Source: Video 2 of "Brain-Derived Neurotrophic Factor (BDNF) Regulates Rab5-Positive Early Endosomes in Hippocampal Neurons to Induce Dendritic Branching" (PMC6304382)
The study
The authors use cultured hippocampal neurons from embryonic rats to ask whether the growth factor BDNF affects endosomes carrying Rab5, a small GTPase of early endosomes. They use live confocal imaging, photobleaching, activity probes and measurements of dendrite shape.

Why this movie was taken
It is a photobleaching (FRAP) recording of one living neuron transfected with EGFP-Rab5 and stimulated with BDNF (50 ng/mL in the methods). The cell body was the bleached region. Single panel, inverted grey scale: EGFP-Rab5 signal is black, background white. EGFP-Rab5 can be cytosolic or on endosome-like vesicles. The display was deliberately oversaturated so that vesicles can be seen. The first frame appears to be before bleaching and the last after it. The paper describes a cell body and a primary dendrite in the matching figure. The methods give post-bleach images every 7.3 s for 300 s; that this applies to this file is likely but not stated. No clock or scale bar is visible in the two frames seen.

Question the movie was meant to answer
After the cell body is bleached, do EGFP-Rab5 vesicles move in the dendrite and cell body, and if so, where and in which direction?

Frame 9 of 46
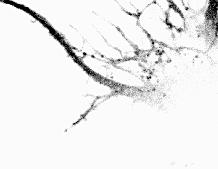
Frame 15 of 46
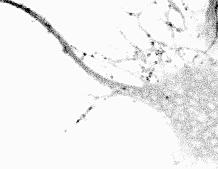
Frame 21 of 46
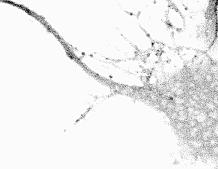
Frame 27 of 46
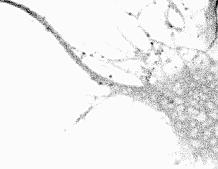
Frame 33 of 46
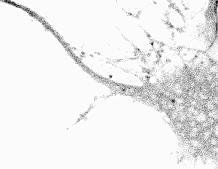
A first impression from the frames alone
A Rab5-rich cargo travels with a bulge of the dendrite, and the shaft is narrow behind it. The mid-shaft swelling and the dark Rab5 punctum at its edge advance together in uneven steps toward the soma (clearest at frames 17-33). The shaft outline is smooth and narrow after they pass, while puncta beside the shaft stay put. A similar swelling already creeps somaward before the bleach, so the transport may not depend on it. The unlabelled third cargo run (frames 36-46) shows no comparable bulge, so not every cargo does this. Possible causes: an oversized endosome or cluster stretching a thin dendrite, a travelling pocket of cytoplasm with vesicles, or an actin or membrane wave carrying the endosome along. If the deformation comes from the cargo, dendrite calibre could limit transport of large signalling endosomes.

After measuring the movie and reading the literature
A one-sided bulge travels down a dendrite
In one event in one living nerve cell, a bulge about 3-4 micrometres long on one side of a dendrite moved roughly 15 micrometres toward the cell body together with a Rab5 spot, and the dendrite returned to its usual width after it passed.

What could not be tested comes first. This is one event in one BDNF-treated cell, imaged with one label. There is no membrane marker, filler or actin reporter, so membrane stretch, cause and motor are inference, and no other movie gave a clean repeat or a usable negative.

What is seen is solid. After straightening the dendrite, its lower edge is pushed out by 1.6-3.5 pixels in frames 10-29 against noise of about 0.2 pixel, at three different thresholds. By the Fig. 4 bar this is half to one micrometre on a shaft about 1.5 micrometres wide. The bulge parks, creeps, jumps about 5 micrometres in one interval and moves on, about 15 micrometres in all, before merging with the wide base. The opposite edge hardly moves.

A Rab5 spot travels with it. Because the spot contributes to the outline, I removed it and looked at fixed shaft segments: the remaining excess still passes through them in order toward the soma and vanishes behind. Synthetic spots leave far less signal outside the spot. The exception is the fast run, frames 23-25, where the off-spot part is small and a broad spot would explain most of the outline. Nor does the spot always lead: in frames 13-14 most of the excess lies ahead of it. And the bulge is already large in frames 10-13 while the spot is weak.

Two parts of the first reading fail. The shaft returns to its earlier width rather than becoming narrow, and the later cargo also shifts its own edge, by up to 1.9 pixels. That cargo is labelled purple in the paper. Saturated swellings shift somaward before the bleach, so bleaching is not required.

The best account, about even odds, is a travelling pocket: a large organelle or vesicle group plus cytosol, accompanied by the Rab5 endosome. An actin-based bulge is a serious rival for the slow phase: about 2.8 micrometres per minute is not far above fly dendritic actin blobs of similar length, although the jump is much too fast for them. A dense vesicle cluster or an adjacent process also remains possible.

The paper tracks this cargo as its green trajectory and the bulge is visible in Fig. 4, but the text, legends, Figs 3-5 and data sheets I looked at do not mention it. The nearest opened work describes travelling pearls in zebrafish axons and cites axon widening by large cargo. I found no dendritic case with a Rab5 endosome in open titles and abstracts. I score it as a modest, single new case of a known kind.

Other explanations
1) Dense vesicle cluster or tubular train that looks like a bulge with little membrane stretch: about 18%. For: off-spot area is 0.5-0.8 of shaft signal; EGFP-Rab5 cannot tell membranes from cytosol. Against: it lies outside the baseline edge.
2) Actin-based deformation carrying or accompanying the endosome: about 17%. For: slow phase (frames 10-22) moves about 3.4 um in 72 s, about 2.8 um/min, and actin blobs in fly dendrites are 1-6 um long, move both ways and average 1.4 um/min (PMC6168249); bulge present when spot is weak; ruffle-like veil in frames 1-3. Against: 5 um in one frame; soma-to-tip direction of neurite actin waves (PMC4805541); actin not imaged; the blob passages read report actin signal, not shaft widening. A mixed case (actin bulge plus independent endosome run) is not excluded.
3) An outside structure, such as a thin labelled process along the shaft: about 10%. For: one-sided, spot up to 4.5 px off axis. Against: no persistent process on that edge.
4) Spot halo, saturation, focus or drift: about 5% for the whole event; in frames 23-25 halo may explain most of the outline. Against elsewhere: synthetic spots, three thresholds, still opposite edge.

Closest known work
Nearest opened: PMC11661087 (passages): 'traveling pearls' in membrane-labelled zebrafish sensory axons, and states that actin rings expand when large cargo such as mitochondria and lysosomes pass (citing Wang 2020, Costa 2020). Left as new: a dendrite, a Rab5 spot tracked with the bulge, seconds-scale frames, movement to the soma; one event only, without membrane marker.
PMC7105375, Costa 2020 (passage): axon diameter increase upon cargo trafficking with myosin-driven return.
Wang et al. 2020 J Cell Biol: not found in search; known only through citations.
PMC6168249 (passages): actin blobs in fly dendrites, both directions, average 3.1 um long, 1.4 um/min; similar size and slow speed; no cargo or width in the passages read.
PMC4805541 (passages): actin waves widen neurites and enrich vesicles, soma to tip, minutes scale.
PMC10035078 (search opening only): dynein and dendritic late endosomes.

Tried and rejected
First centreline failed beyond 115 px and was redone. Rejected: halo of a point spot for the whole event, though not for most of the outline in frames 23-25; threshold choice; shaft narrowing behind the bulge; strict absence of an edge effect for the later cargo; spot always at the leading edge. Edge values near x=90 and x=128 discarded because side processes touch the outline. Video 1 not counted because of compression blocks. Video 5 width kymograph too noisy to be a negative. In a check the off-spot centroid correlation (r=0.99, steps 0.89) uses a window that follows the spot, so I rely on the fixed segments instead.

